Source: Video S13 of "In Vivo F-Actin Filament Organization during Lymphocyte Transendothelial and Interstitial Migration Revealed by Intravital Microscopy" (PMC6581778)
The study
The authors use confocal intravital microscopy of the mouse inguinal lymph node to film lymphocytes and their F-actin in and around high endothelial venules (HEVs), the vessels through which lymphocytes enter the node.

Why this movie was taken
It belongs to a set testing inhibitors of the actomyosin system. Lymphocytes from LifeAct-GFP mice (LifeAct labels F-actin) were either left untreated and unstained (green) or treated with latrunculin B, which sequesters actin monomers, and stained with CellTracker Orange (magenta; these also carry LifeAct-GFP, so may look whitish). Both were injected intravenously into one mouse. Vessels are outlined by Alexa Fluor 647 anti-PECAM-1 antibody (indigo). Single panel; 1 frame per 30 s over 60 min, about 25X; scale bar 60 µm. The printed clock runs from 0:00:00.000 to 0:01:00.000, apparently standing for 60 min. The drug progressively washes out after transfer.

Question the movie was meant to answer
How do treated and untreated lymphocytes compare in their position, shape and movement in and around the HEVs over the hour?

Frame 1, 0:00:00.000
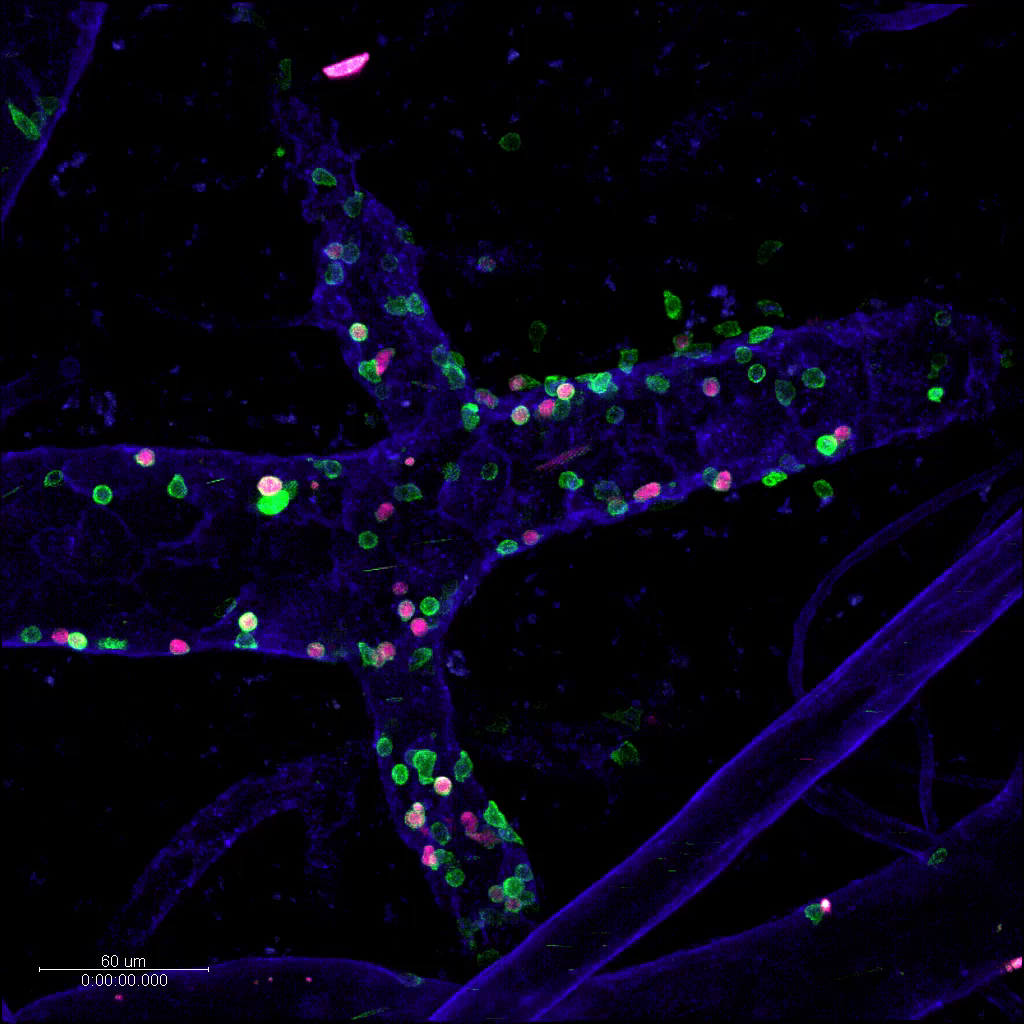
Lymphocytes are leaving the blood through a branching HEV, whose endothelium is outlined by PECAM-1. In lymph nodes generally, they tether and roll through L-selectin, chemokine signals activate LFA-1 so that they arrest, and they then crawl, cross the endothelium and migrate into the tissue. Crawling and squeezing through the wall need actin polymerisation at the front and actomyosin contraction. Arrest relies on integrins, but not on integrins alone: in neutrophils, latrunculin B spares rolling yet weakens adhesion to ICAM-1 (PMC13685610). Latrunculin B, the probable drug here, starves polymerisation of monomers, so the test is which steps fail and whether they recover as it washes out.

Both populations have already been captured: they gather along the HEV branches, while the smooth, straight vessel nearby holds almost none, consistent with HEV-specific recruitment. Thin streaks in the lumen are probably cells carried past by flow during scanning. Untreated cells are further along: many are angular or elongated, and several lie outside the wall, especially above the right-hand branch. Treated cells are mostly round and remain over or against the HEV, though a few are elongated. Some keep a LifeAct rim, so cortical F-actin is probably not abolished. In a flattened view, cells overlying the vessel could be in the lumen, within the wall or just outside, and movement cannot yet be judged.

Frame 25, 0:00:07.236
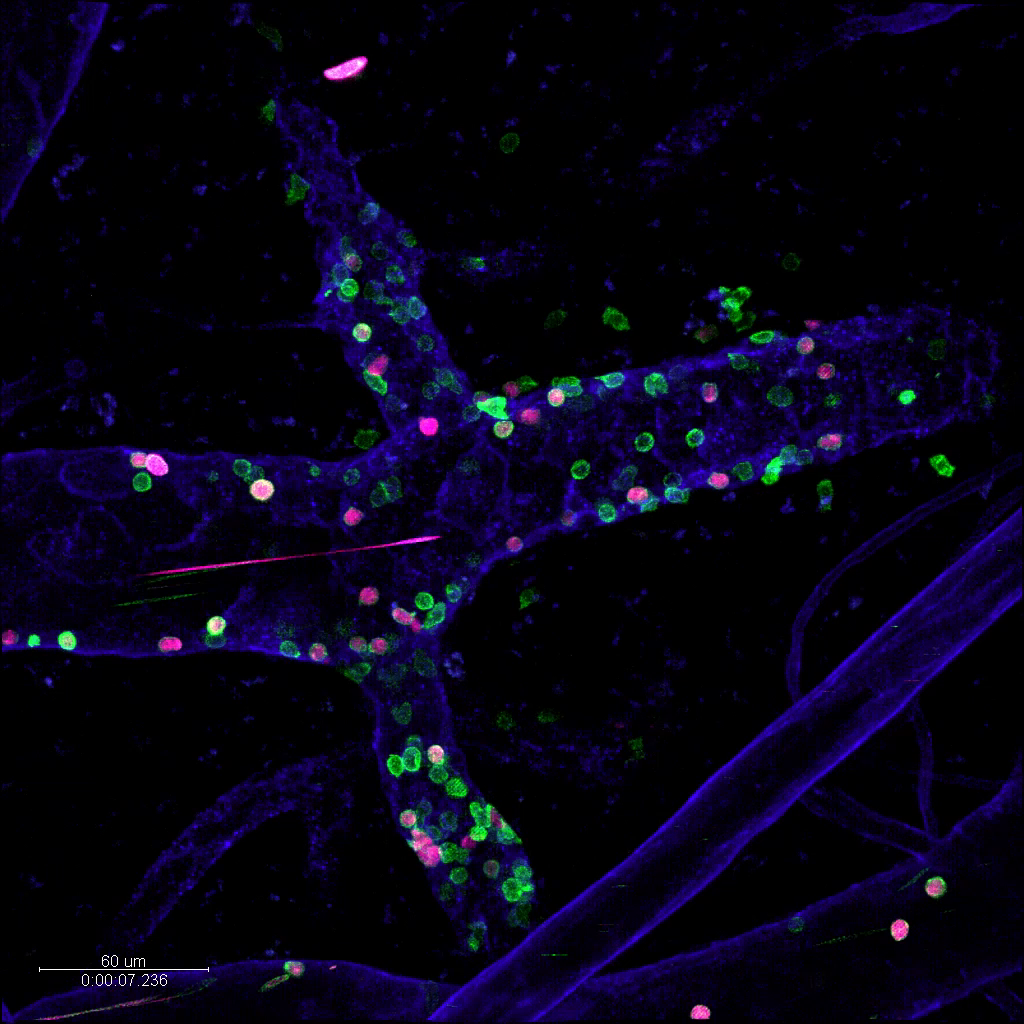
The treated lymphocytes can still arrest but hardly crawl, separating adhesion from motility as expected if actin assembly is limited. Over about 7 minutes, many stay round and shift only a few micrometres, at most roughly a cell diameter. These shifts already share a route: about 5–7 µm toward the junction along the right-hand branch, and up to 11 µm away from it in the trunk. That pattern suggests slow slip under blood flow rather than searching, though weak crawling is possible. A new treated cell lodges at the upper junction and holds there for several minutes, while long streaks show that blood is still flowing. Integrin adhesion is therefore probably sufficient to resist shear, at least in these cells.

Untreated neighbours change shape and rearrange along the same walls, consistent with cortical F-actin being remodelled for crawling. More now lie beside the upper-left branch and below the junction, outside the PECAM-1 outline, and those above the right-hand branch have regrouped, showing interstitial movement. The elongated treated cell far from the HEV barely moves, so elongation alone does not prove migration. A treated cell near the right-hand wall may be outside, but the projection leaves this uncertain.

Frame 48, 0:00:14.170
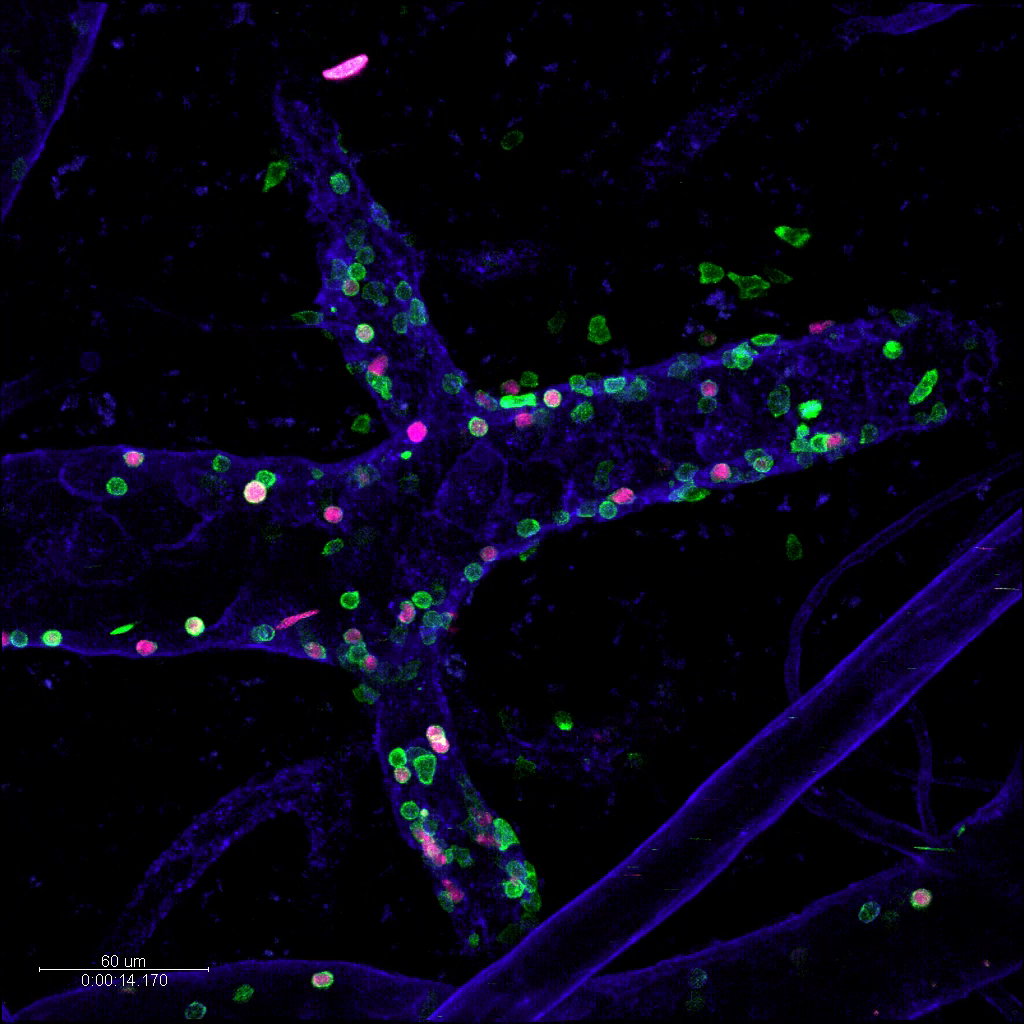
Treated lymphocytes still hold on to the HEV and appear to be dragged slowly rather than crawling. Several stay round while creeping about 5–9 µm in about 7 minutes, toward the junction in the side branches and away from it along the left-hand trunk, the same route as before. This shared route suggests that flow drains into the trunk and shear makes their integrin bonds slip, although slow residual crawling remains possible. Others barely move, and one on the trunk's upper wall disappears early, so adhesion is not always lasting.

Untreated cells pursue individual paths. Above the right-hand branch, the cluster disperses into angular cells, the leader advancing roughly 30 µm with pauses, as expected of actin-driven interstitial migration. Another moves from outside the branch tip to overlie it, showing that overlap alone does not place a cell in the lumen. The faint treated cell near that cluster, probably outside the vessel, stays almost still, so motility shows no clear recovery yet.

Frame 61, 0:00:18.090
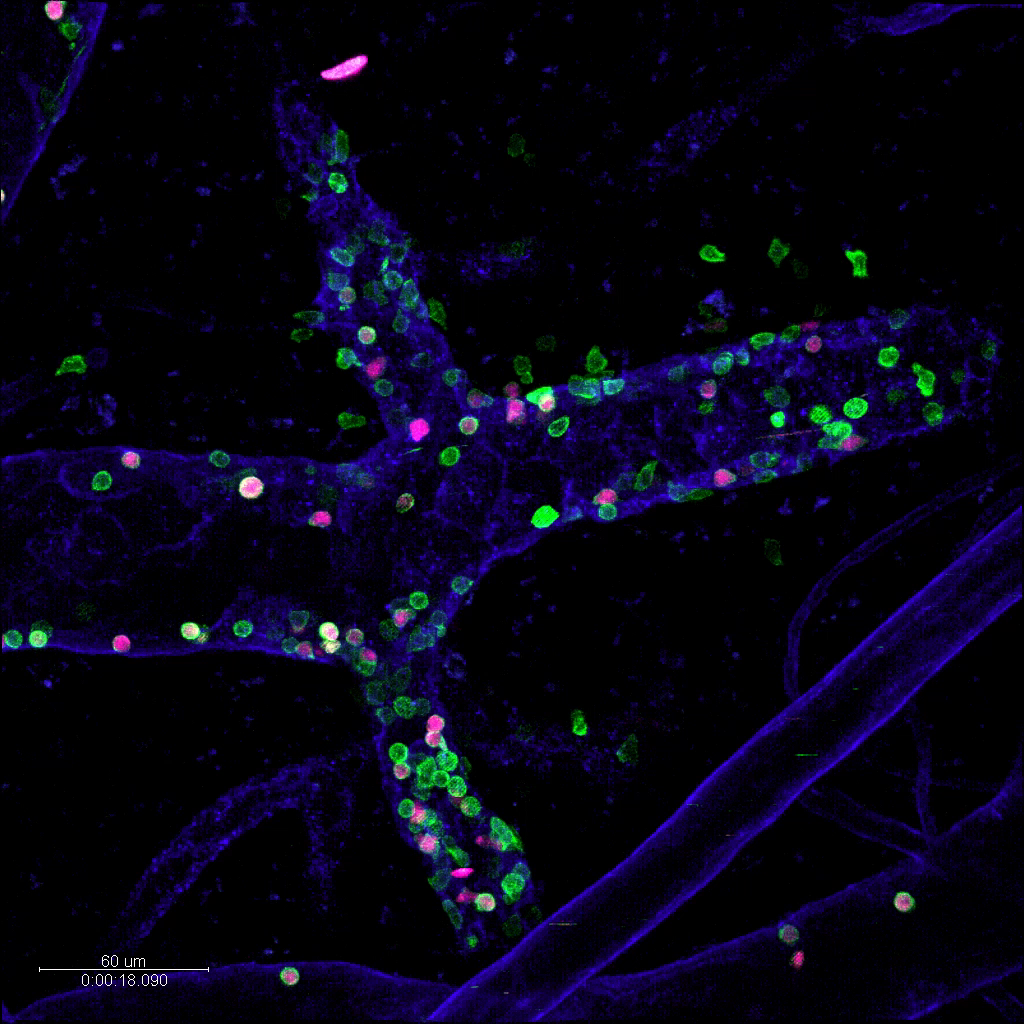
The HEV keeps capturing cells of both populations, but mainly the untreated ones convert arrest into travel. Bright, round untreated cells now crowd the lower and right-hand branches, probably fresh arrivals that have yet to polarise. Treated cells lodge too, two of them at the lower junction, while one beside the right-hand branch's lower wall disappears, most likely detached.

Arrested treated cells still slide the same way: up to about 9 µm away from the junction along the left-hand trunk and 6 µm toward it in the right-hand branch, while neighbours stay put. A round untreated trunk cell drifts similarly, so slow drag probably reflects weak attachment before crawling rather than a purely drug-induced defect.

In the tissue, the untreated leader above the right-hand branch covers about 25 µm while changing shape, and another crosses over 20 µm of tissue in one or two minutes. The faint treated cell nearby shifts only some 4–5 µm, so recovery remains unproven.

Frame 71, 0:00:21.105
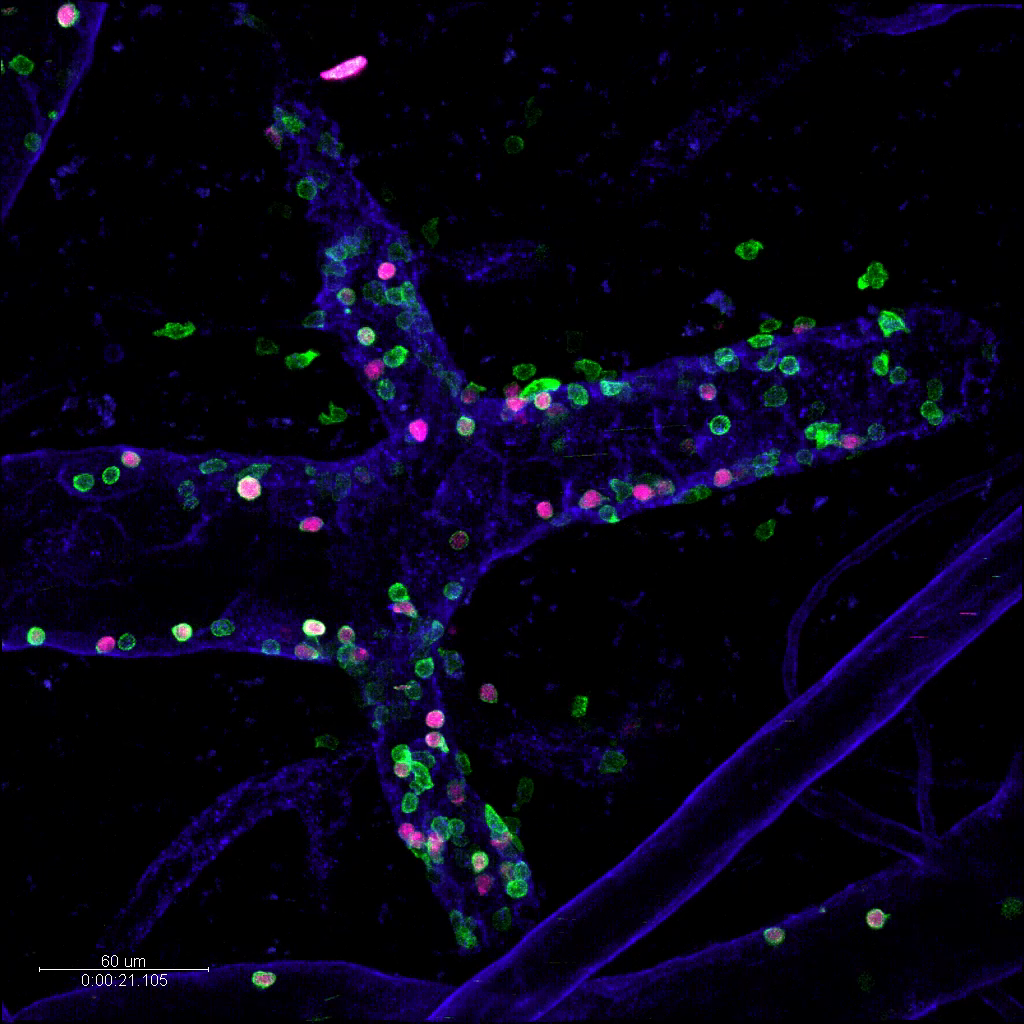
Untreated lymphocytes are now leaving the HEV and migrating in the tissue, while most treated cells still get no further than adhesion. One untreated cell straddling the left wall of the upper-left branch lengthens and ends about 15 µm clear of the PECAM-1 outline, probably completing its exit. Farther out, another covers nearly 40 µm in 3 minutes, heading toward that branch; such speed needs rapid F-actin turnover.

Capture is often brief: large, bright untreated cells appear at the lower junction and are soon gone, probably rolling or released before firm arrest. New treated cells lodge in the upper-left and right-hand branches, and those on the left-hand trunk still slide up to about 5 µm away from the junction. In the large lower vessel, treated cells shift together by 5–12 µm, again favouring drag by flow.

A round treated cell appears in the tissue beside the lower branch, then stays still. Its route was not seen, so it could have crossed the wall or risen from deeper tissue; recovery remains uncertain.

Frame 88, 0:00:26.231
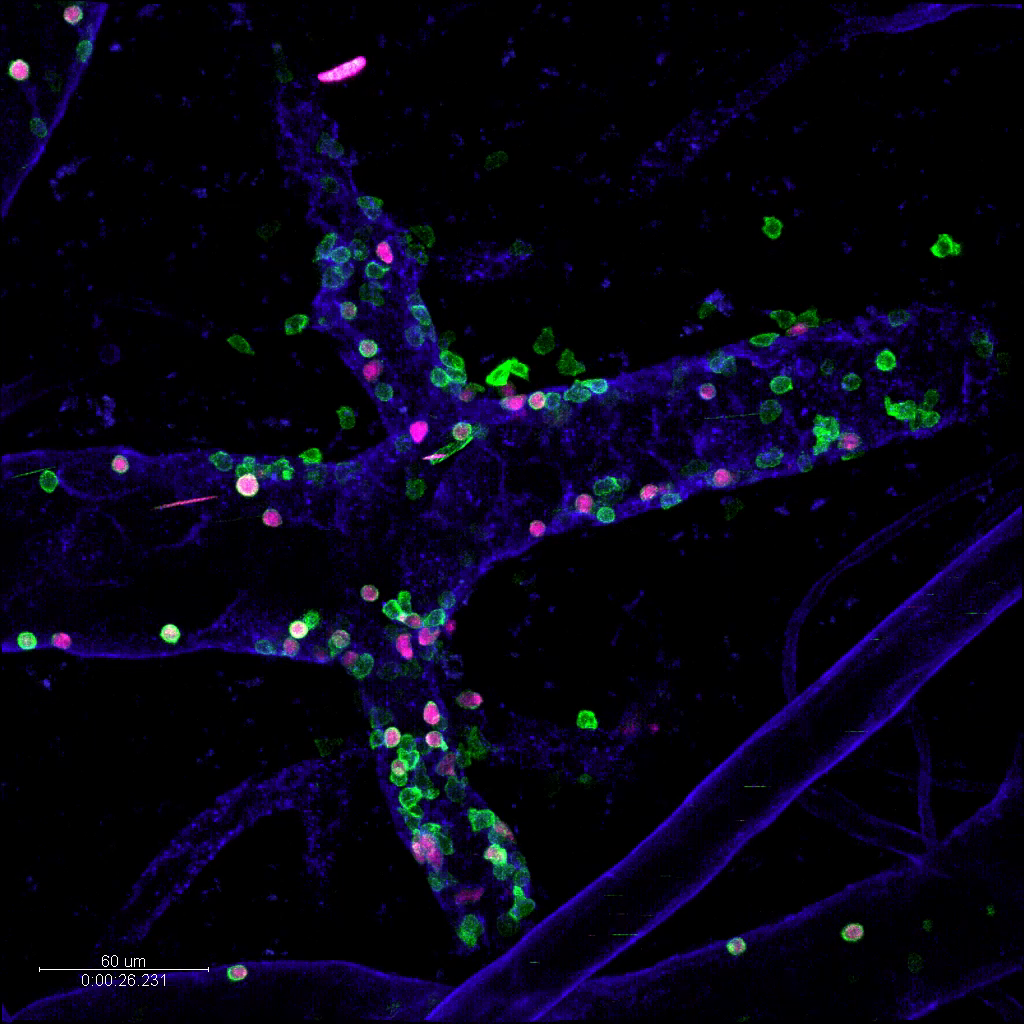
Untreated lymphocytes keep moving from the HEV wall into the tissue. One on the right-hand branch's upper wall ends about 12 µm further out, while its brighter neighbour, at first flattened along the wall, gives way to a lobed profile standing off it, either one cell protruding or two overlapping cells. Leaving the wall this way probably needs actin-driven protrusion. The interstitial leader covers about 28 µm, roughly 5–6 µm/min.

On the endothelium, treated cells still mostly slip. Two in the left-hand trunk slide steadily 14–16 µm away from the junction, and those in the large lower vessel shift 10–14 µm in one direction. Treated cells also collect at the lower junction, at least some of them creeping up from the lower branch. Nearby treated cells hold fast, so bond strength probably varies.

The treated cell beside the lower branch, previously still, now becomes oval and moves about 7 µm toward the vessel, mostly late. If it is outside the lumen as it appears, flow cannot explain this. It may be an early sign of recovering motility, though one small displacement could also be a passive push.

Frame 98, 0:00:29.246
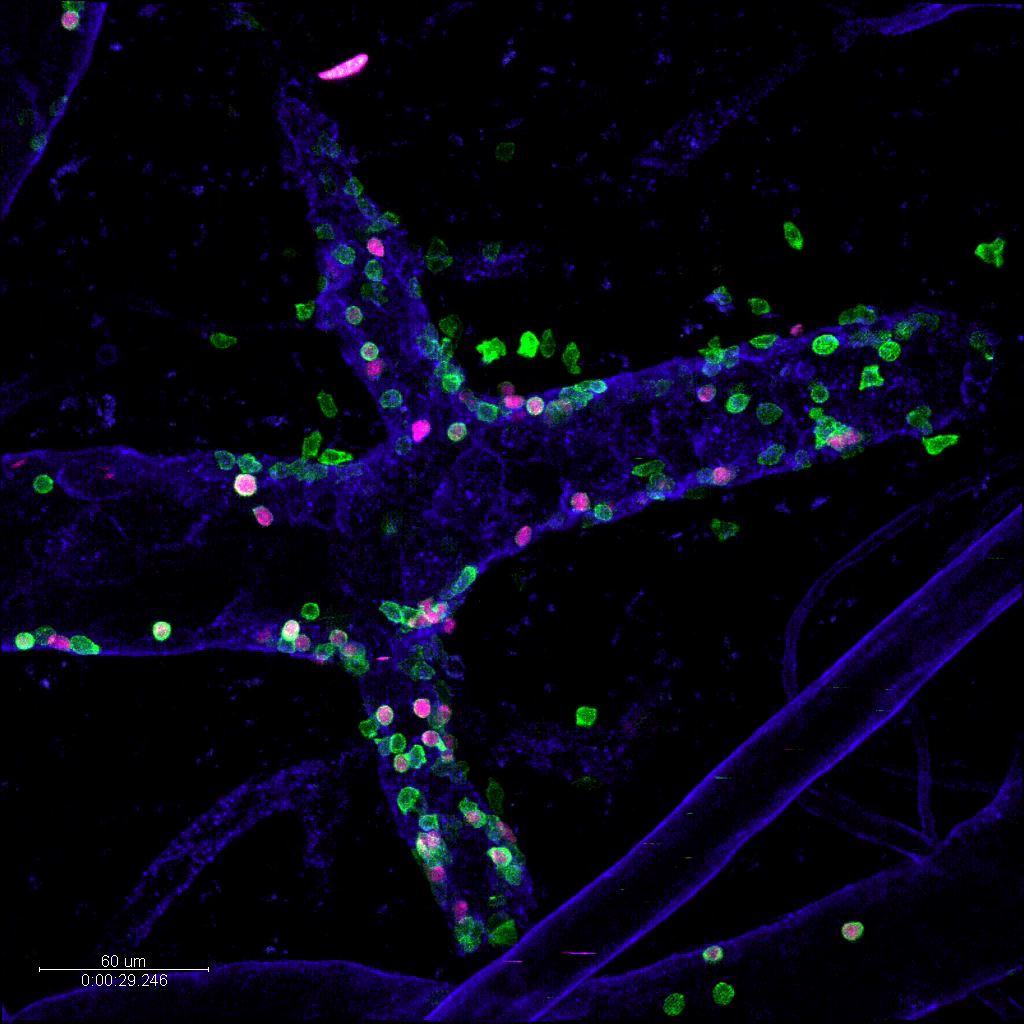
Untreated lymphocytes keep leaving the HEV, while treated cells drag or lose their grip. In about 3 minutes, one untreated cell from the cluster near the right-hand branch's tip emerges beyond its lower wall, probably by transmigration, and the interstitial leader advances about 16 µm. The bright lobed profile above that branch separates into two cells, both clear of the wall.

Along the HEV, one treated cell on the right-hand branch's lower wall becomes oval and slips about 5 µm toward the junction. Those on the trunk slide only 2–3 µm or hold. Treated cells vanish from the trunk, lower junction and right-hand branch, most likely detached by flow. Integrin-based arrest is therefore often temporary when crawling does not follow.

The treated cell beside the lower branch continues about 10 µm toward the vessel, now overlapping its wall. Sustained, directional movement strengthens the case for partial recovery of motility, though its depth remains uncertain.

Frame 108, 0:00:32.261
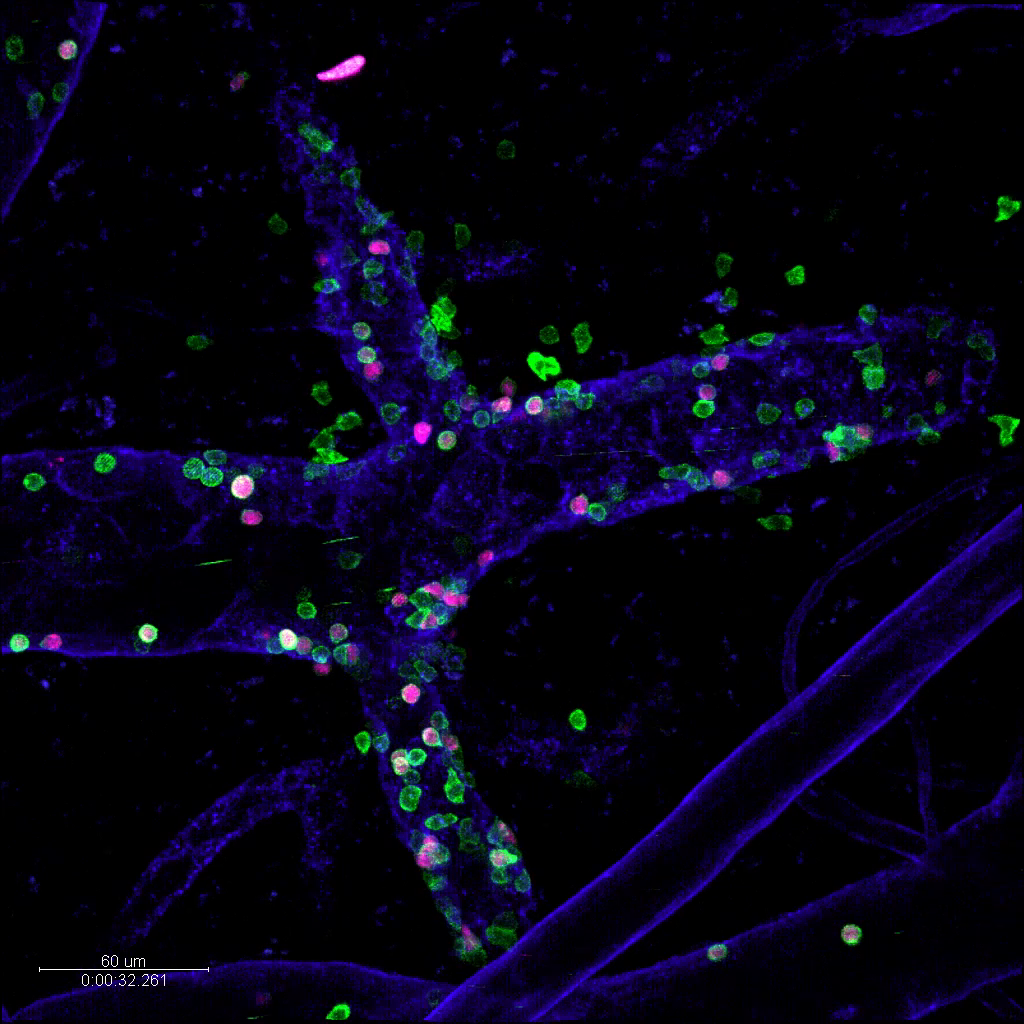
The gap between adhesion and migration persists halfway through the hour. Untreated lymphocytes are clearly at home in the tissue: the cell that emerged near the right-hand branch's tip travels about 24 µm in 3 minutes, well clear of the wall and now branched, which supports completed transmigration. The interstitial leader advances another 16 µm. Two others turn toward vessels, one covering about 22 µm to reach the upper-left branch, so exit does not commit cells to moving straight away.

On the endothelium, the oval treated cell on the right-hand branch's lower wall slides steadily about 15 µm toward the junction. Two in the trunk shift 4–5 µm the opposite way, while neighbours hold, again fitting flow drag on bonds of uneven strength, though slow crawling remains possible. One treated cell leaves the lower branch; another lodges near the right-hand branch's upper wall.

A faint treated cell partly overlapping the trunk's lower wall, close to the junction, edges about 2 µm outward and now lies mostly outside the PECAM-1 outline. It may be a very slow exit, but so small a shift could also be a change of depth. The treated cell suspected of recovering cannot be followed confidently among those at the lower branch, so recovery remains unproven.

